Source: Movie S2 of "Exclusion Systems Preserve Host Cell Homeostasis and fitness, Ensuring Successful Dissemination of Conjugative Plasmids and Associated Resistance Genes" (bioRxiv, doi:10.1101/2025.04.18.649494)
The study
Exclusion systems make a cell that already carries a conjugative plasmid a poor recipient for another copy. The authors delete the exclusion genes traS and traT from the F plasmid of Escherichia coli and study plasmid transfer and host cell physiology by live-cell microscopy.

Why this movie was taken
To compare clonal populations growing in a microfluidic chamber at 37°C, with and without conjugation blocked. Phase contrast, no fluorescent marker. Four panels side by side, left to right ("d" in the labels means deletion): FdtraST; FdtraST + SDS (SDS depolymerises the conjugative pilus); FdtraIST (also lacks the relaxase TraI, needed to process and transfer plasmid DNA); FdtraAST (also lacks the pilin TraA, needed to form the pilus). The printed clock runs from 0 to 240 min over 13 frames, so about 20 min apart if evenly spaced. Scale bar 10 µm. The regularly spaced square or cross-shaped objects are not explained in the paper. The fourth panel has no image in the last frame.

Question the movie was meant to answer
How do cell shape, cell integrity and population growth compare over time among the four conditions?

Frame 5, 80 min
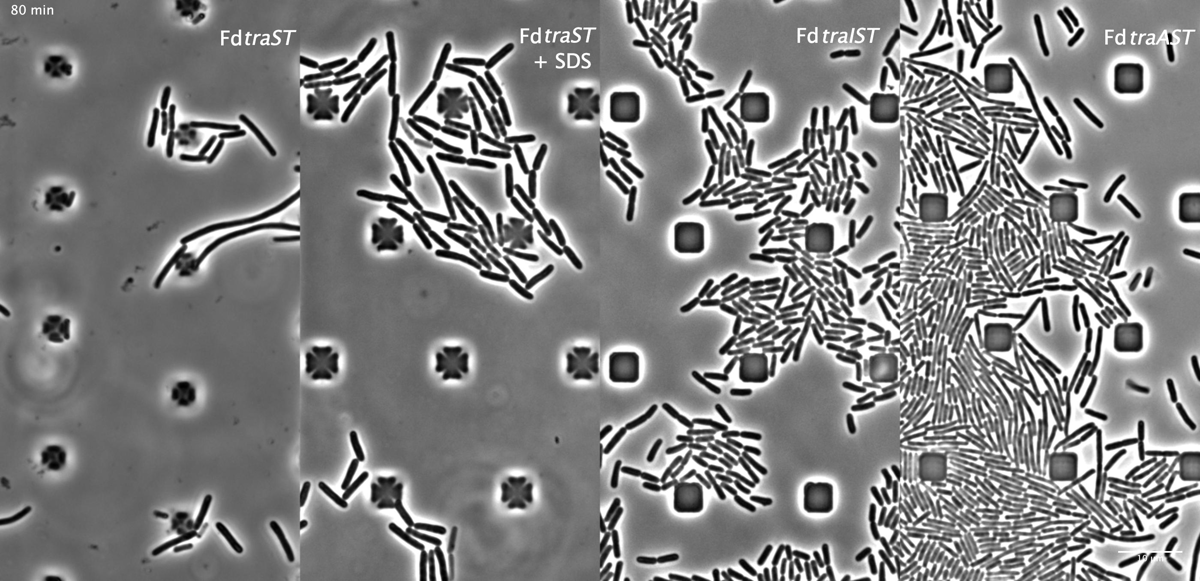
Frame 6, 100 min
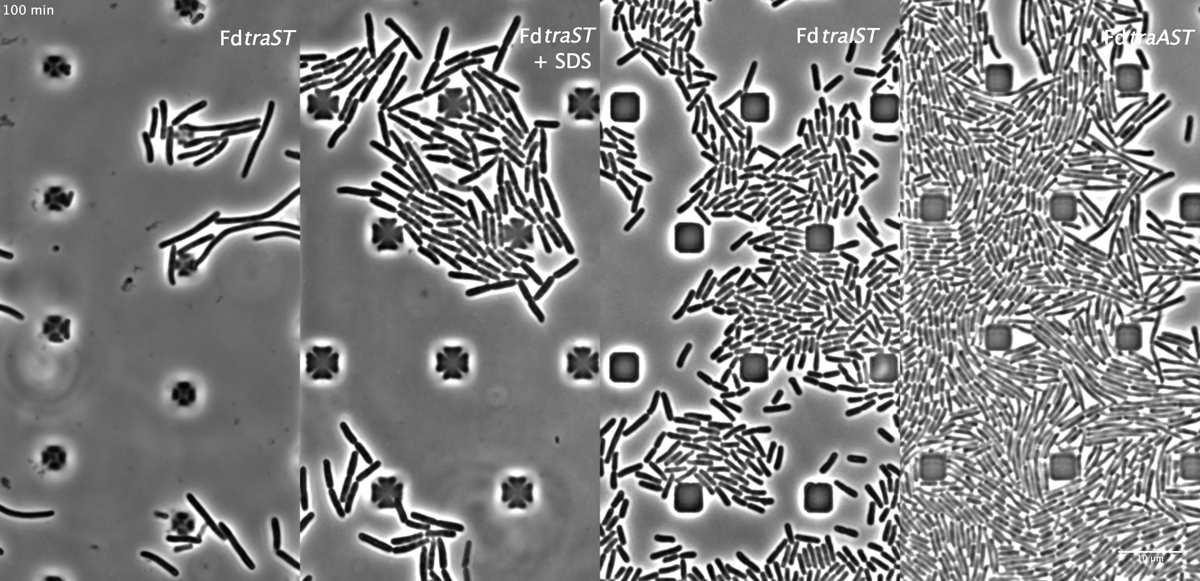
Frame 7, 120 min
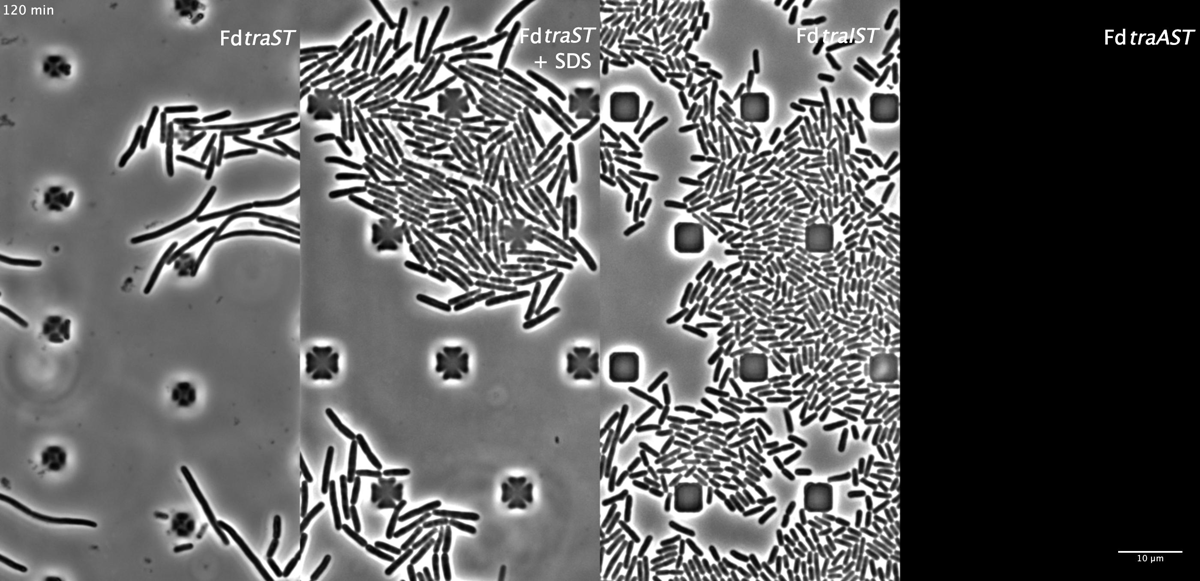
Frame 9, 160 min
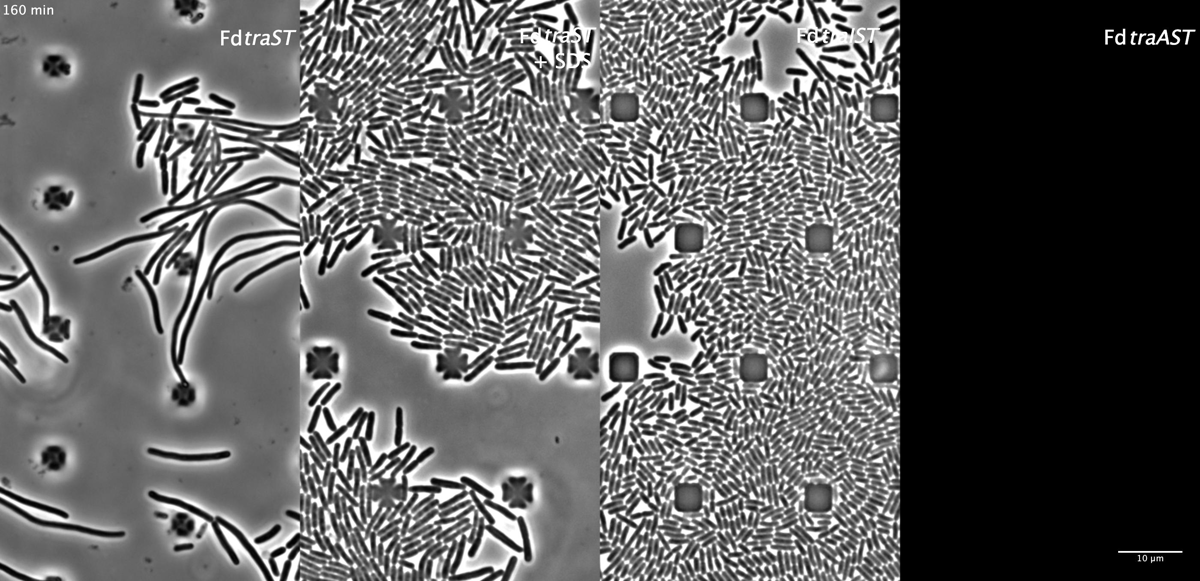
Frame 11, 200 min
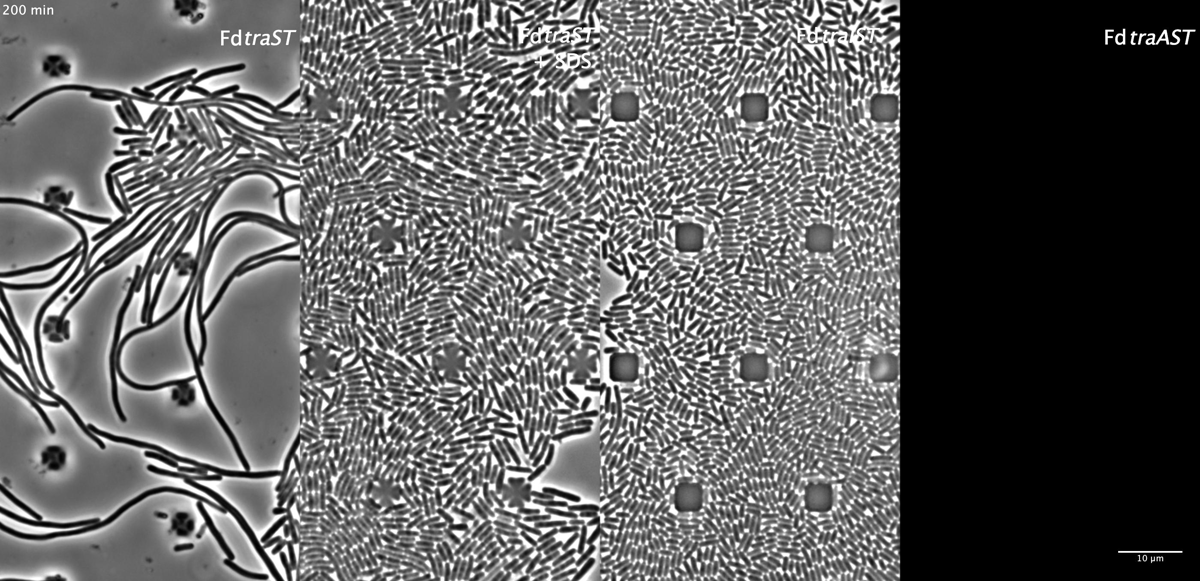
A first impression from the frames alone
Short dividing lineages persist and accumulate beside filaments in a clonal population. Seen: the upper cluster gains rods of only a few micrometres from 80 to 240 min while adjacent cells become filaments. Other short rods appear near the lower pillar from about 140 min. Inference: cells could differ in mating history, in expression of the transfer genes, or in SOS threshold. Rods could also be shed by filaments, or plasmid mutants that no longer transfer could be spreading. The variation is clear but its cause is unknown.

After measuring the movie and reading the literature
Some cells keep dividing while neighbours become filaments
In one field of bacteria whose plasmid keeps re-entering its own hosts, two of three cells starting side by side went on dividing as rods for about 100 minutes while the third elongated at a similar rate and became a filament; why is untested.

What could not be tested comes first. The movie is phase contrast at 20-min steps in one field, so no cause can be read from it, and families can be followed by eye only to about 100-120 min. Inheritance of shortness is not shown.

What is seen is a real mixture. Cells carry F without traS and traT, so the plasmid can re-enter its own hosts. The upper cluster starts as three cells around a pillar. Two of the three keep dividing as rods and one becomes a filament. At 80 min the filament founder has 18.6 µm of length in two cells, while the founder below it has 18.4 µm in four. Their lengths double in about 35 and 31 min. In this single matched pair, division differs much more than growth. By 200 min 54 rod objects in the upper-left zone have a median of 3.2 µm, like the transfer-dead traIST panel, while a filament elsewhere in the panel reaches 37.6 µm. Neither of two measured transfer-blocked panels has such filaments. Of two other movies, S3 repeats the mixture and S1 does not clearly.

Several results went against a simple story of short lineages. The filament founder divided once, and a longer middle cell divided too. Rods on one side of the upper cluster reached 8-10 µm. The lower rods, visible from 80 min rather than 140, may be daughters of a 9.8 µm cell. Some small rods are inert. Length did not track plasmid foci in two of three S3 frames.

I favour a leaky, variable division block, at about 45%. Rods produced by longer cells (22%) and plasmid mutants that no longer transfer (18%) remain open; the authors isolated such mutants in liquid culture. Chance escape from mating by a whole packed cluster is unlikely at the published mean transfer rate, but this is inference. SOS alone is unlikely, because the authors' lexA3 cells still filament.

The source prints what appears to be this same field in Fig. 1C and plots the mixed lengths in Figs 3C, S4C and S5, and dividing fraction in Fig. 1F. It also suggests that many short focus-negative cells are non-viable. What remains, beyond the source and the three literature papers whose passages I opened, is one side-by-side comparison of founders. That is a modest new case of known clonal variability.

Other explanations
1. Rods produced by longer cells, about 22%. For: the lower rods may descend from a 9.8 µm cell; middle filaments leave pieces of about 4-8 µm; the authors cite asymmetric polar division of filaments as one possible source of DNA-deficient cells. Against: founders A and C were short at 0 min and gave rods before filaments reached them (2 of 3 upper founders).

2. Plasmid mutants that no longer transfer, about 18%. For: three suppressors were isolated, growing normally in liquid; late rods have traIST-like length. Against: A and C would both have to carry one at the start, and A-side rods still reach 8-10 µm. No sequencing or donor test exists here.

3. Differences in mating history or tra expression as the main cause, about 12%. Length against bright green foci in S3: Spearman 0.17 (n=32, 120 min), 0.12 (n=35, 140 min), 0.44 (n=47, 165 min), with pillar pieces, split cells and relatives among the objects. Two of three frames show nothing.

4. Plasmid-free cells or contaminants, about 3%. Viable cells kept the plasmid in the authors' assay, though focus-negative cells are mostly short.

5. Imaging artefact: excluded for the existence of rods and filaments.

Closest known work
Nearest: source preprint 10.1101/2025.04.18.649494 (opened). Same field, mixture of lengths printed and plotted. Left as new: the side-by-side founder comparison, 1 field, 1 matched pair.

PMC9849209 (passages opened): wild-type F transfer, same group; donors and recipients of all lengths mate. No filament/rod families in the passages read.

PMC8406263 (passages opened): SOS after F-like transfer detected in only a small fraction of recipients. Same kind of variability; one-way mating, no division fates in the passages read.

PMC13717191 (passages opened): lethal zygosis with RK2 in cells lacking exclusion; fitness and colony data; cites the source for filamentation.

PMC9233674 (abstract in search result only): filaments of uropathogenic E. coli with mixed fates.

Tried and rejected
Threshold segmentation of the whole panel counted pillars and merged cells; discarded. Pillar-contaminated medians in a check ("below", lower pillar) not used. Length against green foci in S3: no consistent relation. The left small rod in S1 could not be segmented. My earlier reading that the lower rods trace to short founders was withdrawn after a check. Tracing families past 120 min was not possible at 20-min steps in a crowd.

